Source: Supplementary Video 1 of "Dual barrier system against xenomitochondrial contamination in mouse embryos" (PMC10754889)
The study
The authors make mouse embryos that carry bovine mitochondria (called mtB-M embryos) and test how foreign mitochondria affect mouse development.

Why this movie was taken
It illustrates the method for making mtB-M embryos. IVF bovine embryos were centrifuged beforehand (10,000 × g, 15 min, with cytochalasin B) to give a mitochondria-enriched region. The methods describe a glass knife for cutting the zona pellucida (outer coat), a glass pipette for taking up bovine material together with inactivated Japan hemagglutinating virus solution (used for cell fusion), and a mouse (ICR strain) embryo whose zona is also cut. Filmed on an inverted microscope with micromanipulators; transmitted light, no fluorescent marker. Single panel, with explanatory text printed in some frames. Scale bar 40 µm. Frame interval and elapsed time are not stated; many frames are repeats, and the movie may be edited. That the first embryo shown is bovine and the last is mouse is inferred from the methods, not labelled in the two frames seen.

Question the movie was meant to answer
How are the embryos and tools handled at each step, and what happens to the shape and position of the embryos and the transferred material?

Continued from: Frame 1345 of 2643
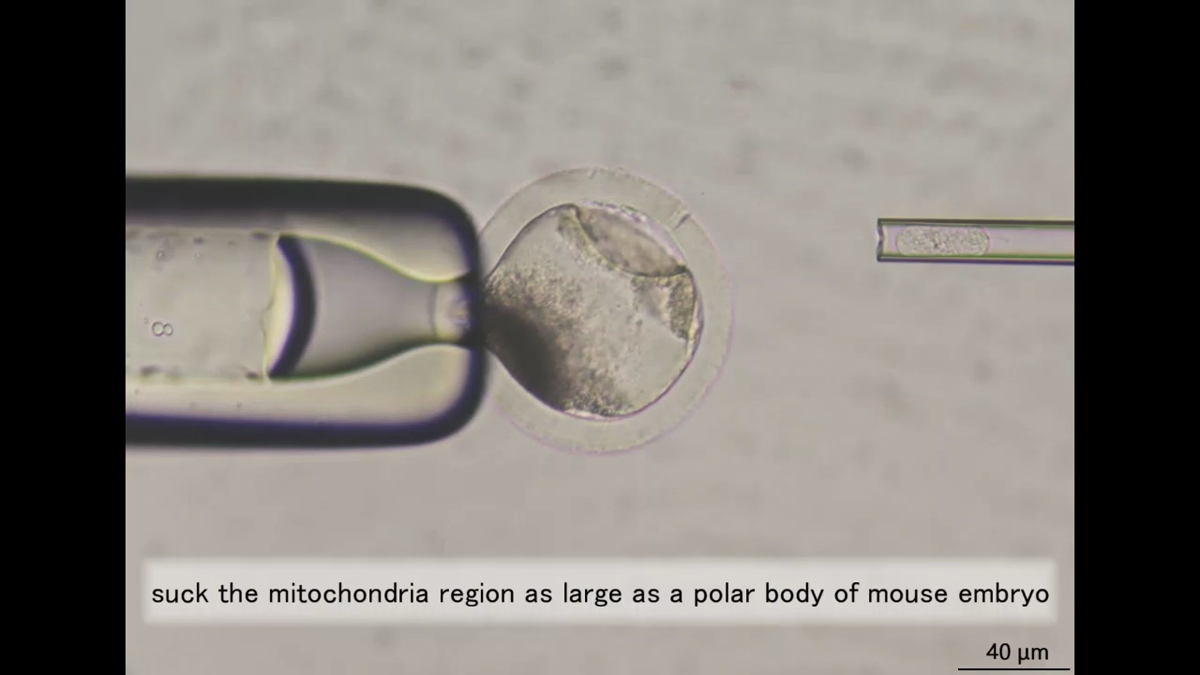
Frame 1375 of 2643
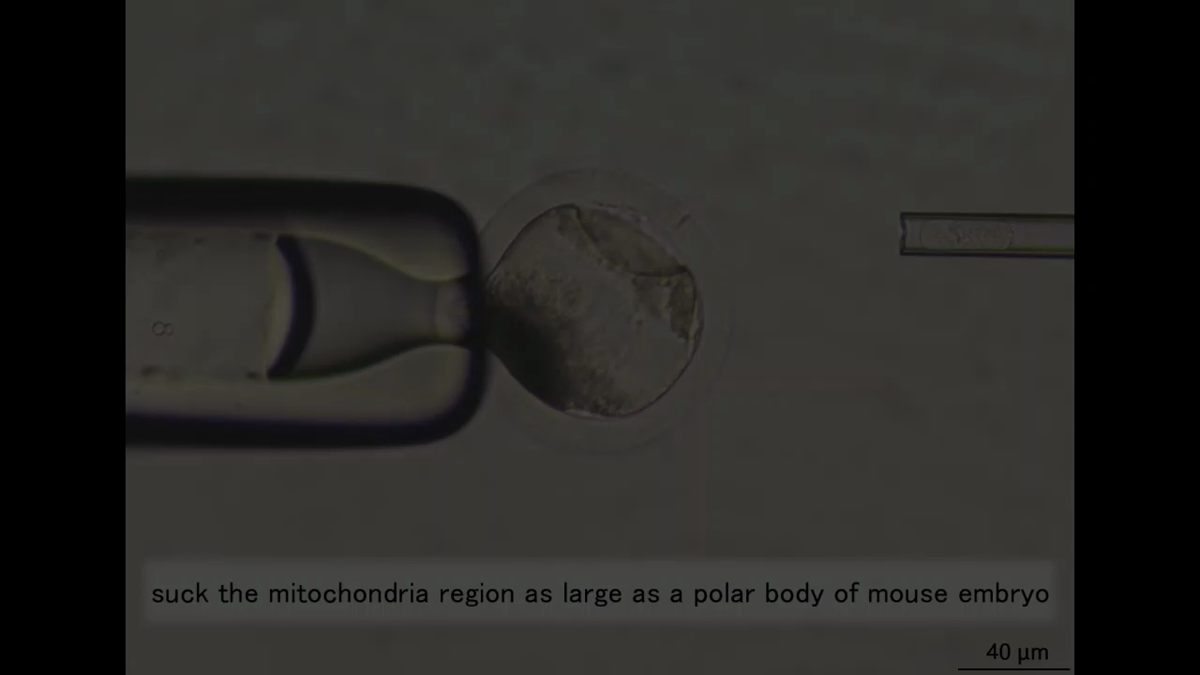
The detached piece of donor cytoplasm holds together as a separate body, and the donor cell does not visibly change. As the pipette moves a little further away, the piece keeps its length, its rounded ends and its distance from the mouth, so it travels with the surrounding fluid without spreading or leaking. That supports the idea of a resealed membrane, although the fading picture hides fine detail and the interval is probably brief.

Treated as a rounded cylinder, the piece is only about 1% of the donor cell's volume, a ratio that does not depend on the doubtful scale bar. Its share of mitochondria is probably larger, because it came from the enriched pole, but that is not measured here.

The donor's hollow neither fills nor deepens, its remaining layers stay put and the slit stays narrow, so there is no visible rapid refilling. The darkening is an edit and says nothing about viability.

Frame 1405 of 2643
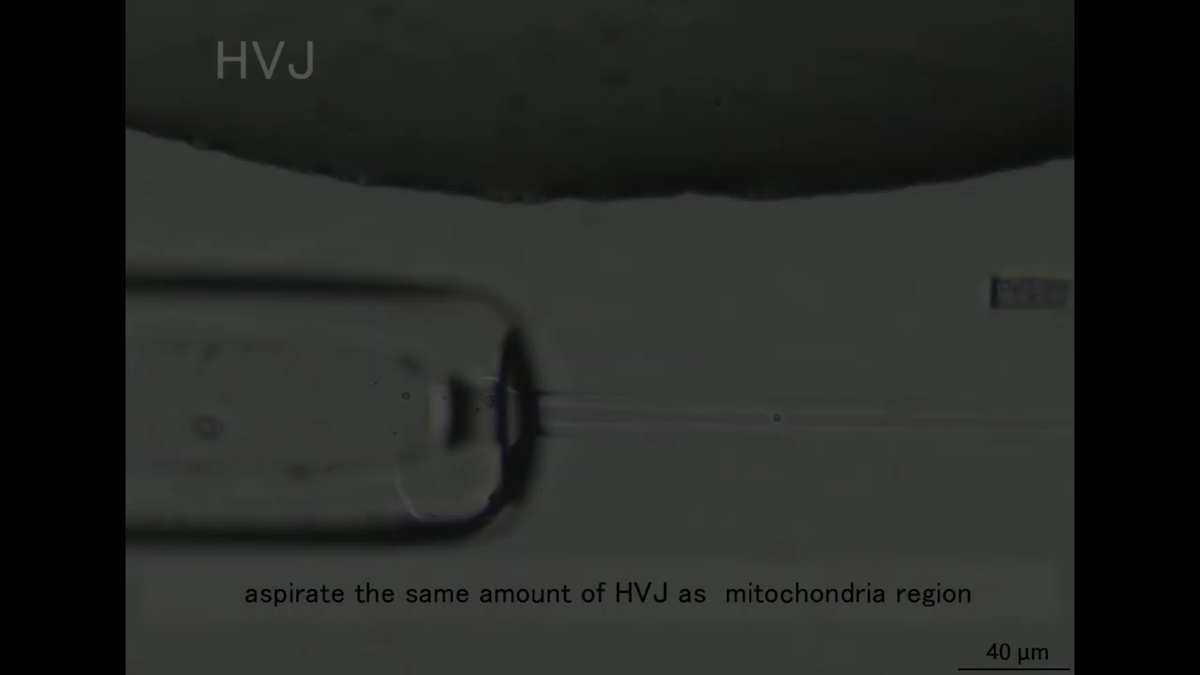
The detached bovine cytoplasm is about to be paired with the agent meant to make membranes fuse, but no virus uptake is visible yet. After a cut in the movie the donor is gone, and the large curved body labelled HVJ is probably a drop of the virus solution, with the tools waiting outside it, perhaps in oil. Speckled material now reaches the transfer pipette's mouth, but its outline is too indistinct to tell whether this is the same piece or whether it is still sealed.

HVJ (Sendai virus) is known to bind sialic acid-bearing surface molecules through its HN protein, while its F protein refolds to pull two lipid bilayers together. Inactivation prevents replication but can leave these proteins working. The virus should therefore join the piece's membrane to the mouse embryo's, delivering cytoplasm without puncturing the cell. The requested equal volume probably standardises the dose, since excess virus can damage membranes.

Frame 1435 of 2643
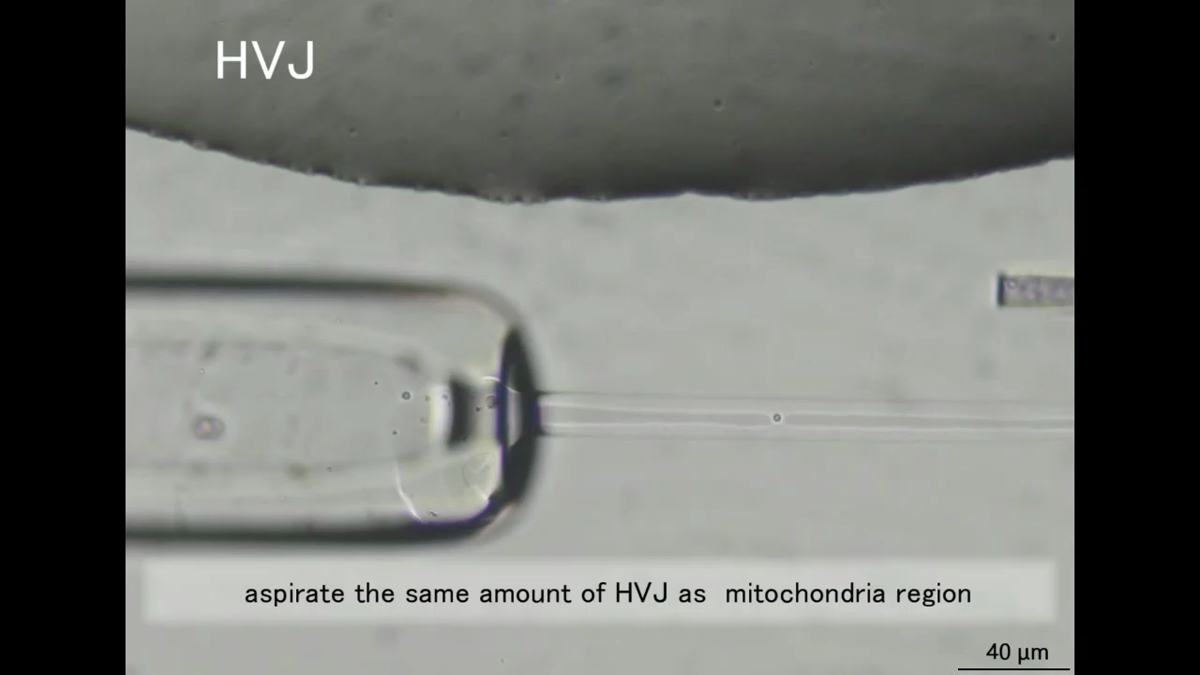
The bovine cytoplasm has not yet met the virus: the pipette stays outside the HVJ drop, and only the picture brightens as the scene fades in. The clearer view does show coarsely granular material filling the bore right up to the mouth, much like the piece taken from the donor's mitochondria-rich pole. It is therefore probably that piece, moved forward from its earlier position deeper in the glass. That would let virus drawn in next sit directly against its surface, where HN could bind, with little fluid between to dilute it. The piece's far end lies out of view and no membrane can be resolved, so whether it is still sealed remains open.

The drop keeps a sharp, unmoving border with the surrounding fluid, which supports the idea of a watery virus solution under oil. Such a boundary would keep the virus away from the cytoplasm until the pipette enters the drop.

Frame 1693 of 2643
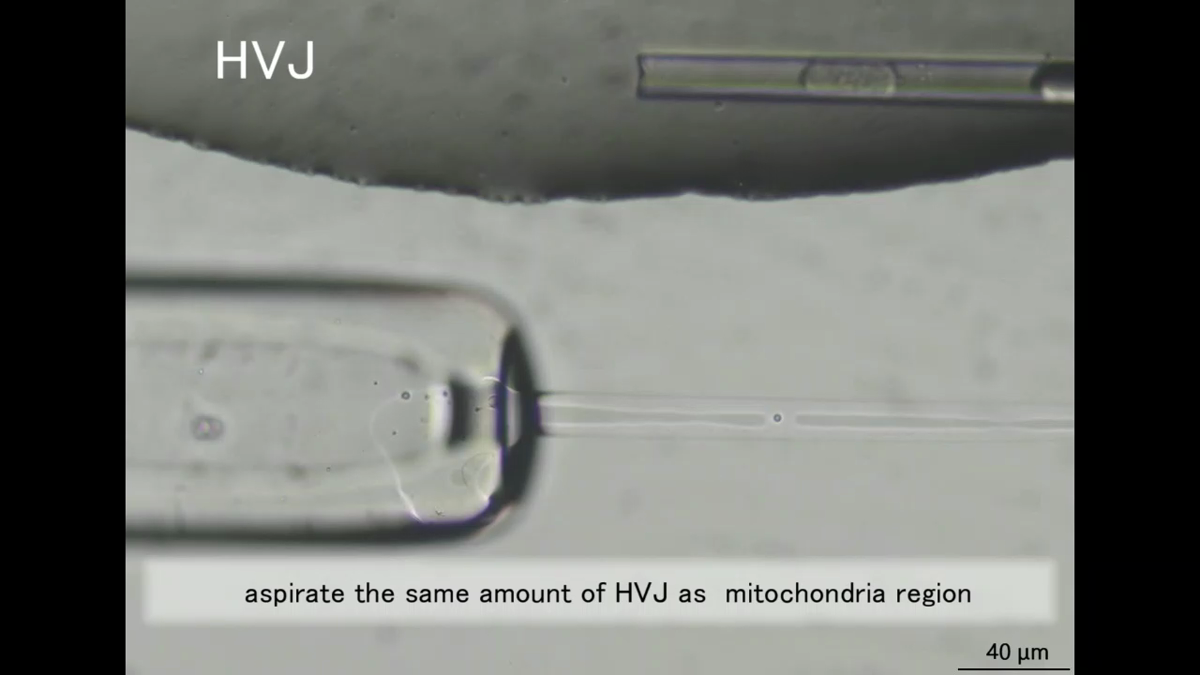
The bovine cytoplasm has now met the virus: with the pipette inside the HVJ drop, suction draws in a clear column ahead of the piece. The piece first stays at the mouth, then slides inward quickly, slowing late in the interval. The fluid boundary behind it retreats in step, so uptake rather than drifting explains the gap. By the end the column is about 1.7 times as long as the piece, more than the requested equal amount, though some may be expelled later.

The piece keeps its length and shows smooth, rounded ends against clear fluid, strengthening the case that it is still sealed in membrane. A few specks trail behind it, either debris or shed granules. It nearly fills the bore, so virus probably reaches mainly its front face and a thin film along its sides. There HN could begin binding sialic acid, but binding is invisible here, and fusion still needs the mouse cell's membrane as partner.

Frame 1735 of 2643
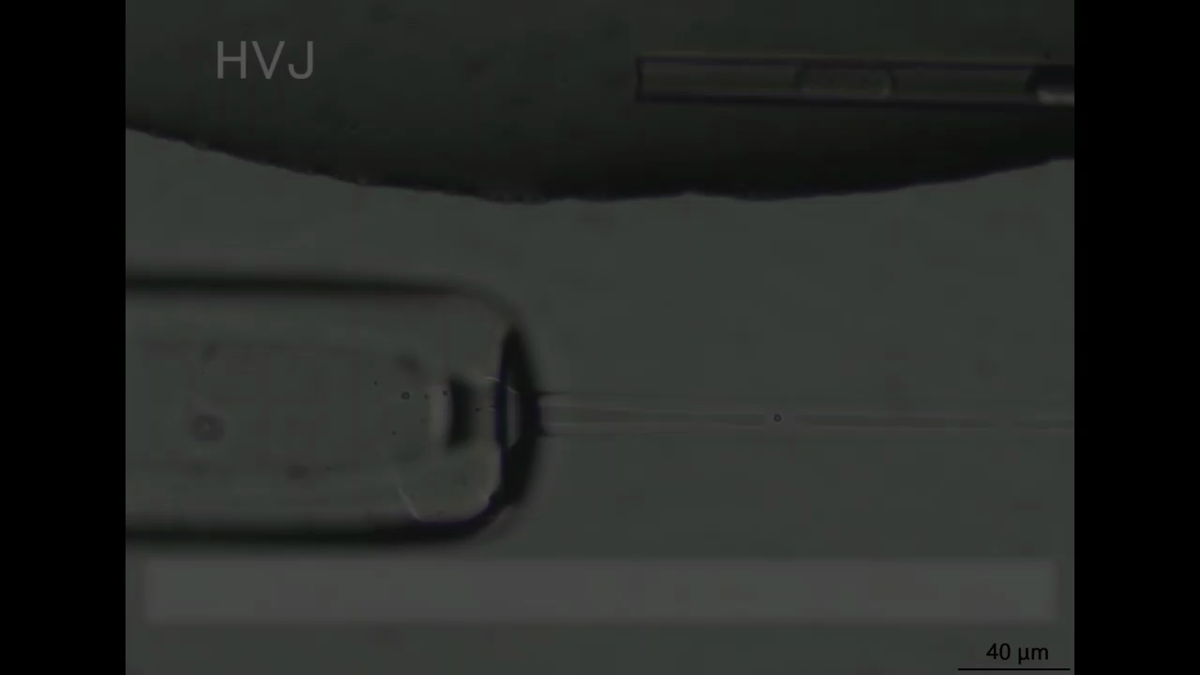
The bovine piece holds steady behind its virus column, and nothing visibly changes before the scene fades out. Suction has essentially stopped: the piece and the fluid boundary behind it keep their places in the pipette, apart from a shift toward the mouth too small to interpret. The clear column is still about 1.6 times the piece's length, so it exceeds the requested equal amount, and none is visibly expelled here.

The piece keeps its rounded ends and does not swell, burst or spread while next to the virus solution, so there is no sign of gross membrane damage. HVJ can lyse cells at high dose, but this hold is probably too brief, and the fading picture too dim, to exclude subtle injury. HN could be binding the front face unseen. The fade is an edit, so how long the cytoplasm stays with the virus before transfer is unknown.

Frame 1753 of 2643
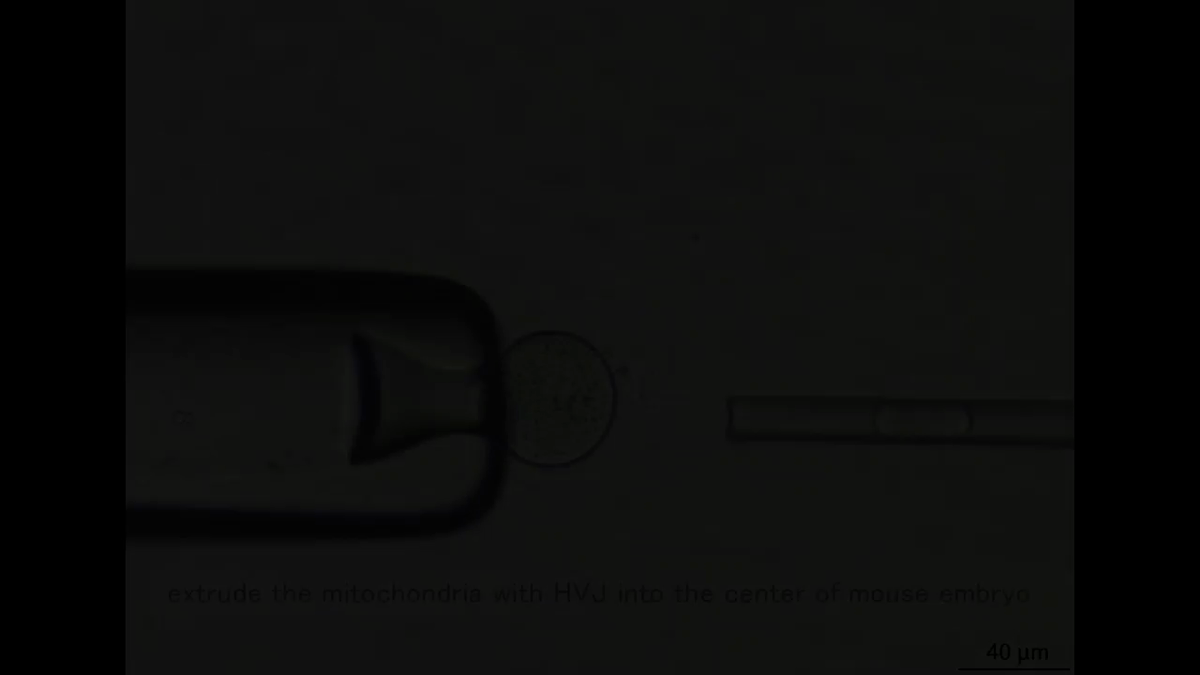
The bovine cytoplasm and its virus are now facing their recipient, a single rounded cell that the printed label calls a mouse embryo. After an edit, the piece sits in the pipette with much the same rounded ends and relative length, so it has probably stayed sealed. It still has about 1.5 times its length of clear fluid ahead of it. Nothing has been extruded yet.

The recipient looks evenly granular, without the donor's dark cap or layers, which fits mouse eggs' low lipid content and the absence of centrifugation. It is also much smaller than the donor. No distinct zona can be made out in this dim picture; faint material on the pipette side could be part of the coat, a polar body fragment or debris, so the cut is not visible.

The label's target, the embryo's centre, challenges my expectation of placement under the zona. The pipette might push the mouse membrane inward, bringing virus and both membranes into close contact, or it might pierce it.

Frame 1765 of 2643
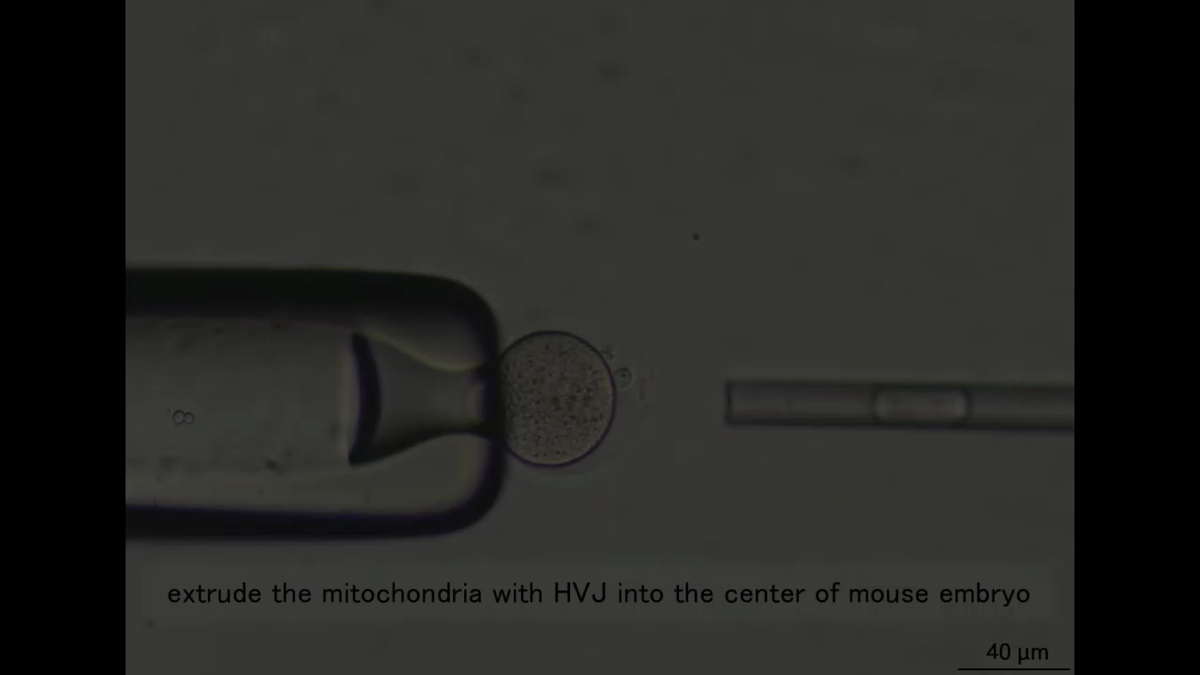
The mouse recipient and the bovine piece do not visibly change or move while the picture brightens, and nothing has been extruded. The clearer view does reveal a very faint halo around the mouse cell, probably its transparent zona, revising my earlier note that no coat could be made out. A small round vesicle and specks lie against the cell on the side facing the transfer pipette, apparently inside that halo. They are probably polar body fragments in the perivitelline space, though debris is possible. No slit or pronuclei can be resolved.

The mouse cell measures about 48 µm by the scale bar, whereas mouse eggs are usually 70–75 µm, adding to doubt about the calibration.

The bovine piece still looks smooth-ended and sealed. Treated as a rounded cylinder, it is roughly 6–8% of the recipient's volume, a larger share than it was of the donor, so fusion could add appreciable foreign cytoplasm. Its mitochondrial dose remains unmeasured.

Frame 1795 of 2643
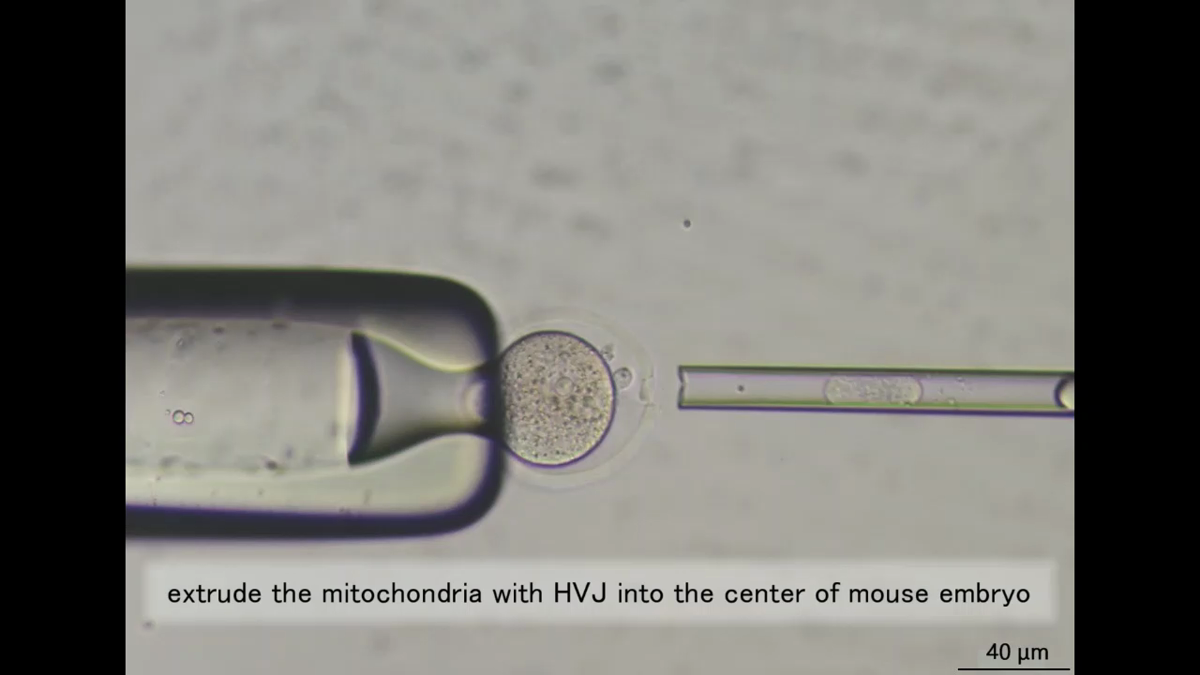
The mouse embryo now shows the architecture it will use to receive the bovine cytoplasm. A thin, transparent zona surrounds the cell, confirming the earlier halo, and the cell sits against the holding side, leaving a wider perivitelline space toward the transfer pipette. The small vesicle lies in that space, close to a short kinked line at the zona that is probably the edge of the cut, although no open slit can be followed. In an earlier version of this method, the mouse zona was cut next to the second polar body so that this could be removed first [PMC4586891]. The vesicle is therefore more likely a polar body remnant than an intact second polar body. One or two smooth round areas within the granular cytoplasm could be pronuclei, but they are too faint to identify.

The cell spans about three-quarters of its coat's diameter, a normal proportion for a mouse egg, so the scale bar is probably wrong rather than the cell unusually small.

The bovine piece approaches with the advancing pipette, keeping its distance from the mouth and its rounded ends, so nothing has been extruded. Virus could already be bound to it, but fusion cannot begin until the two membranes touch.

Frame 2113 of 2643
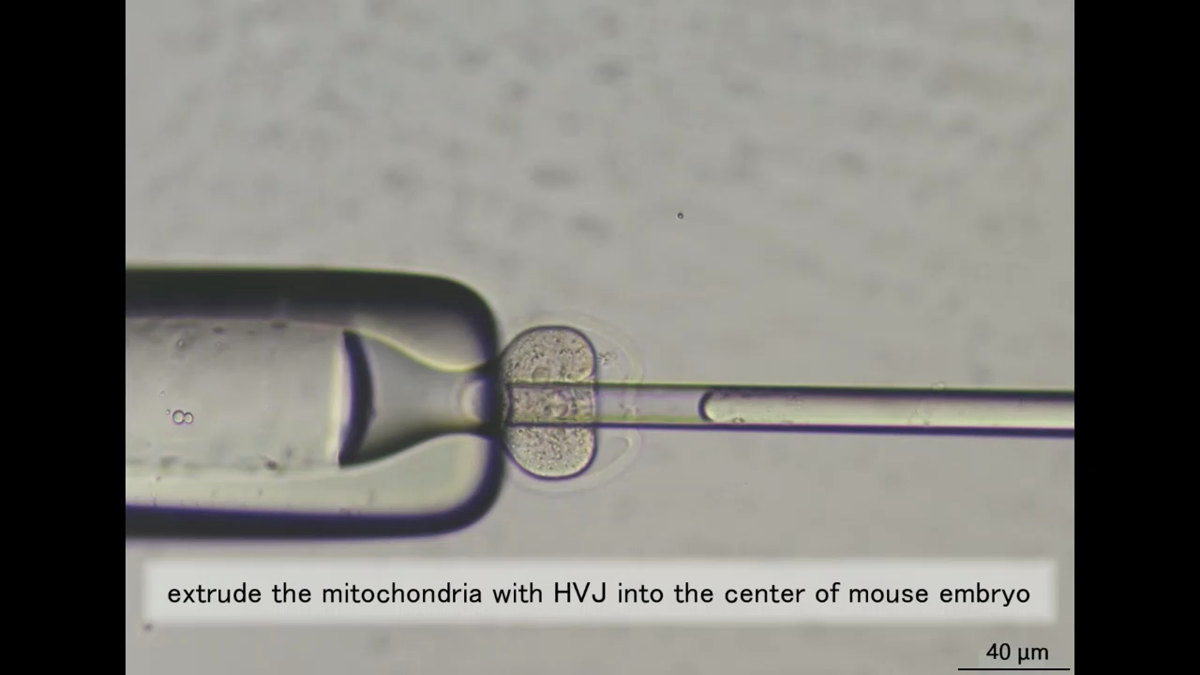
The mouse cell is folding deeply around the blunt transfer pipette, probably without being pierced. The zona does not yield at once: the pipette first presses it against the cell, flattening both, and only then does the coat slip back around the glass near the kinked line. That line is therefore very probably the edge of an opening already cut. The tip backs off, then a second push makes the near surface cave in until the cell is two-lobed, as expected of a flexible, still-sealed membrane. No cytoplasm visibly escapes, though overlap hides the membrane around the tip.

Extrusion starts only once the tip nears the far side of the cell. The clear virus fluid leaves first. The bovine piece follows, its trailing end drawn to a point but still coherent, and the advancing fluid boundary implies that about a third or slightly more of it has passed the mouth by the end. The virus probably enters the pocket around the tip, some perhaps escaping along the glass, so HN could bind both membranes before they are pressed together.

The emerging front is lost against the mouse granules, and fusion cannot be confirmed yet.

